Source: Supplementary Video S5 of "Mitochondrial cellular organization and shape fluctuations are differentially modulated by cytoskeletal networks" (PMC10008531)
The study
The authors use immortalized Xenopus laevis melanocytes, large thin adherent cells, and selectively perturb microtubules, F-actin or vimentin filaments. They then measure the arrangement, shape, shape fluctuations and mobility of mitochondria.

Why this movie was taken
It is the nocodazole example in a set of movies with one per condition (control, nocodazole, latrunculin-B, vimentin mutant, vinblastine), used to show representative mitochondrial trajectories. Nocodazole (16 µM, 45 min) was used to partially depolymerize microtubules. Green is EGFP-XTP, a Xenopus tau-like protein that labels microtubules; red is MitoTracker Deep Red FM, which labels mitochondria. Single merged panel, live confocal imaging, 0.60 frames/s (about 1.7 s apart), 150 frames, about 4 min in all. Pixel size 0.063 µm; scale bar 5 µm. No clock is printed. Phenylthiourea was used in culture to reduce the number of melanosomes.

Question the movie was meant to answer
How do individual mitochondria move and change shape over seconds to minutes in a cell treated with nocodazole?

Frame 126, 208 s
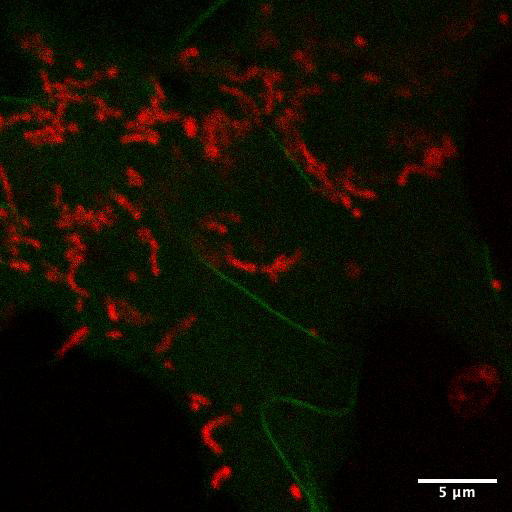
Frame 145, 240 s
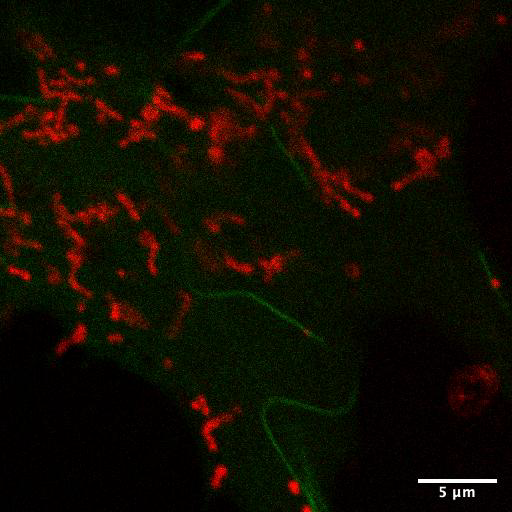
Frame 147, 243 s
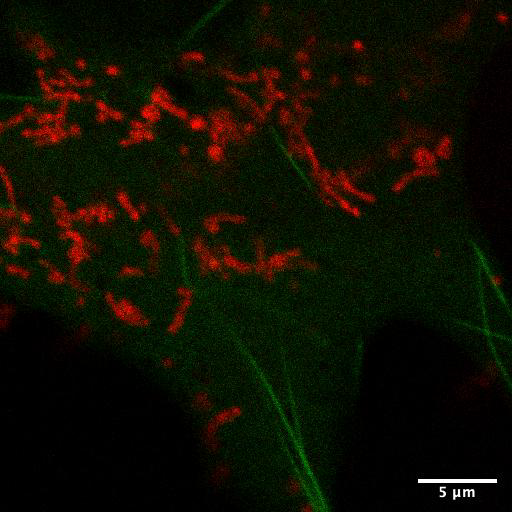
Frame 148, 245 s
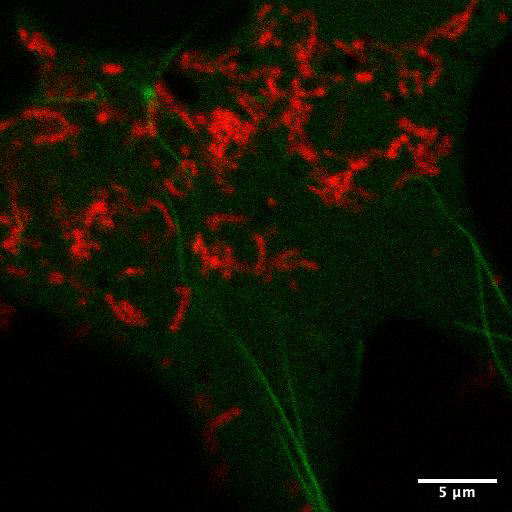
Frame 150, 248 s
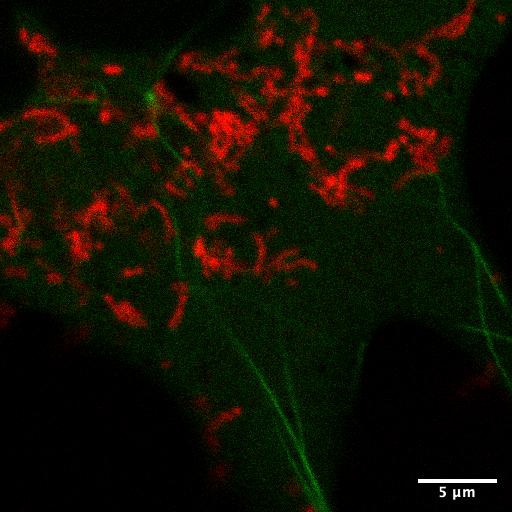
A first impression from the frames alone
The buckled microtubule may continue, out of plane, as the filament that runs up to the centrosome-like focus. Frames: during buckling a faint limb points upward from the kink, and an oblique mitochondrion turns upright until its end reaches the kink. After the plane change at 243–245 s, a filament is seen running upward from almost that place, past a curved mitochondrion and toward the EGFP-XTP focus. Inference: these may be one long microtubule crossing two layers, so the kink could be where it dives in depth, and the rod may have turned by aligning with it. That would make the rotation track-guided although no track was visible along the rod at first.

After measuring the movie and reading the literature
Kinked microtubule spans two depths, misses the focus
In one nocodazole-treated frog pigment cell, a suddenly kinked microtubule continues into a neighbouring focal layer, and a nearby mitochondrion moves up to its kink and swings upright, but the microtubule cannot be followed to the bright centrosome-like spot, from which a separate filament runs to the kink region.

Three tests this claim needs could not be run: no z-stack exists, strands meeting at the kink cannot be resolved, and there is only one event. The one statistical test of coupling came out not significant.

After partial microtubule loss, one of the few long filaments left in this cell suddenly kinks near 210 s. The first reader suspected that it continues in another layer up to a centrosome-like spot, and that a nearby mitochondrion turned by following it. The two-layer filament holds. The link to the spot does not. The link to the mitochondrion is undecided.

The filament bows by about 2 µm, mostly within several seconds, while its lower-right end stays put. A dim limb then points up from the kink. The focus shifts partway down frame 147. In the new plane the limb is bright; its sideways position drifts without a jump through the change, and the old horizontal limb remains faintly visible, meeting the same kink. One filament tilted across two depths is the best reading, 88%. A bright limb joined instead to the bundle below remains possible.

The limb fades out about 5.8 µm from the spot, and three of three candidate gap paths are at background, although the same test detects a fainter strand. That strand, a separate filament, runs from the spot to the kink region, and another goes on toward the lower bundle. Several filaments meet at the kink, so a montage makes them look like one. That crossings anchor bends has been suggested in fibroblasts; here it is inference.

The rod mitochondrion swings from 43° to 79° and closes from 3.4 to 0.4 µm of the kink. It is the only one of 17 cleanly tracked objects to move more than 0.7 µm over this period, and its tip speeds up from 1.0 to 3.3 µm/min when the kink forms. Against coupling, it was already moving, surrogates match its lagged correlation 13% of the time, its steps follow the limb only loosely (r 0.49), nothing lies under it, some rotation may be tilt, and other objects also rotate. I put coupling at 50% and chance meeting at 35%. Cause and mechanism are untested.

The paper reports coupled lateral motion in control cells and lower alignment and mobility in nocodazole. I found no description of this kink or rod; its example from this movie is another mitochondrion. At most this is one new case of a known kind of coupling. Fast volumetric imaging of many kinks would decide.

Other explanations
1. The upper limb runs on to the focus in a third plane (about 10%). For: its end may leave focus; only two planes exist. Against: 3 of 3 gap paths at background, and another filament takes that route.
2. Limb and new-plane filament are two overlapping filaments (about 10%). For: the bright limb could join the bright bundle filament rather than the dim horizontal limb; four strands meet within resolution. Against: no jump in position through frames 144-150, and the old limb still meets the same kink.
3. Rod moves on its own and meets the kink by chance (about 35%). For: tip was already creeping (1.0 µm/min) before the kink; lag not significant (p 0.13); N = 1. Against: speed about triples at the kink and 16 of 17 objects stay within 0.7 µm.
4. Rod rides or is pulled by the faint focus or bundle strand, or by unlabelled vimentin or actin (about 25%, a subset of or alternative to coupling). For: other filaments end at the same place; none under the rod. Against: no direct evidence.
5. Part of the rotation is tilt in depth. For: its length shortens from 54 to 47 px and its lower end dims. Against: both ends also move about 2 µm in plane.
6. Drift or splice artefact (below 3%). Against: at most 0.2 px per frame in the frames sampled before the change, no duplicate frames, focus step localised in frame 147.

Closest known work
Nearest: PMC10008531 (source; opened). Same cells, microtubules moving mitochondria sideways; S7 plots an excursion of about 0.5 µm shared by both. Left as new: an end-on approach over about 2-3 µm to a freshly formed kink, in nocodazole, N = 1.
PMC11697242 (opened in passages): bends and buckles from non-thermal forces; suggests motors, crosslinkers or crossings with other microtubules as anchors, and cites bending in Xenopus melanophores. Fits a kink at a crossing. Differs: fixed fibroblasts, no mitochondria.
PMC13015778 (opened in passages): model of cargo co-migrating with moving microtubules, and cargo rotation by local tracks and motors. Differs: mainly nuclei in neurons.
PMC6013701 (opened by keyword; only reference-list hits, so little tested): rod mitochondria tracked during processive microtubule transport, leading tip slower in retrograde runs (abstract). It cites Pallavicini 2014 on microtubule bending in living cells, not opened.
PMC3069964 and PMC4657045 (abstracts only): elastic organelle-microtubule link in melanophores; buckling of compressed microtubules on kinesin in vitro.

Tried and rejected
Link of the limb to the focus: 3 of 3 gap paths at background, while the same test found the limb and the fainter strand. Track under the rod: none. Splices, duplicates and drift. Timing as proof of coupling: surrogate p 0.13, not accepted. Late shared shift as proof of contact: step correlation only 0.49, not accepted. First rod tracker fragmented in frames 114-122 and 126-127 and was replaced. Patch registration gave an implausible value for the rod and was dropped with its controls, replaced by object tracking. Repeats in S2, S4, S8: no comparable focus step.

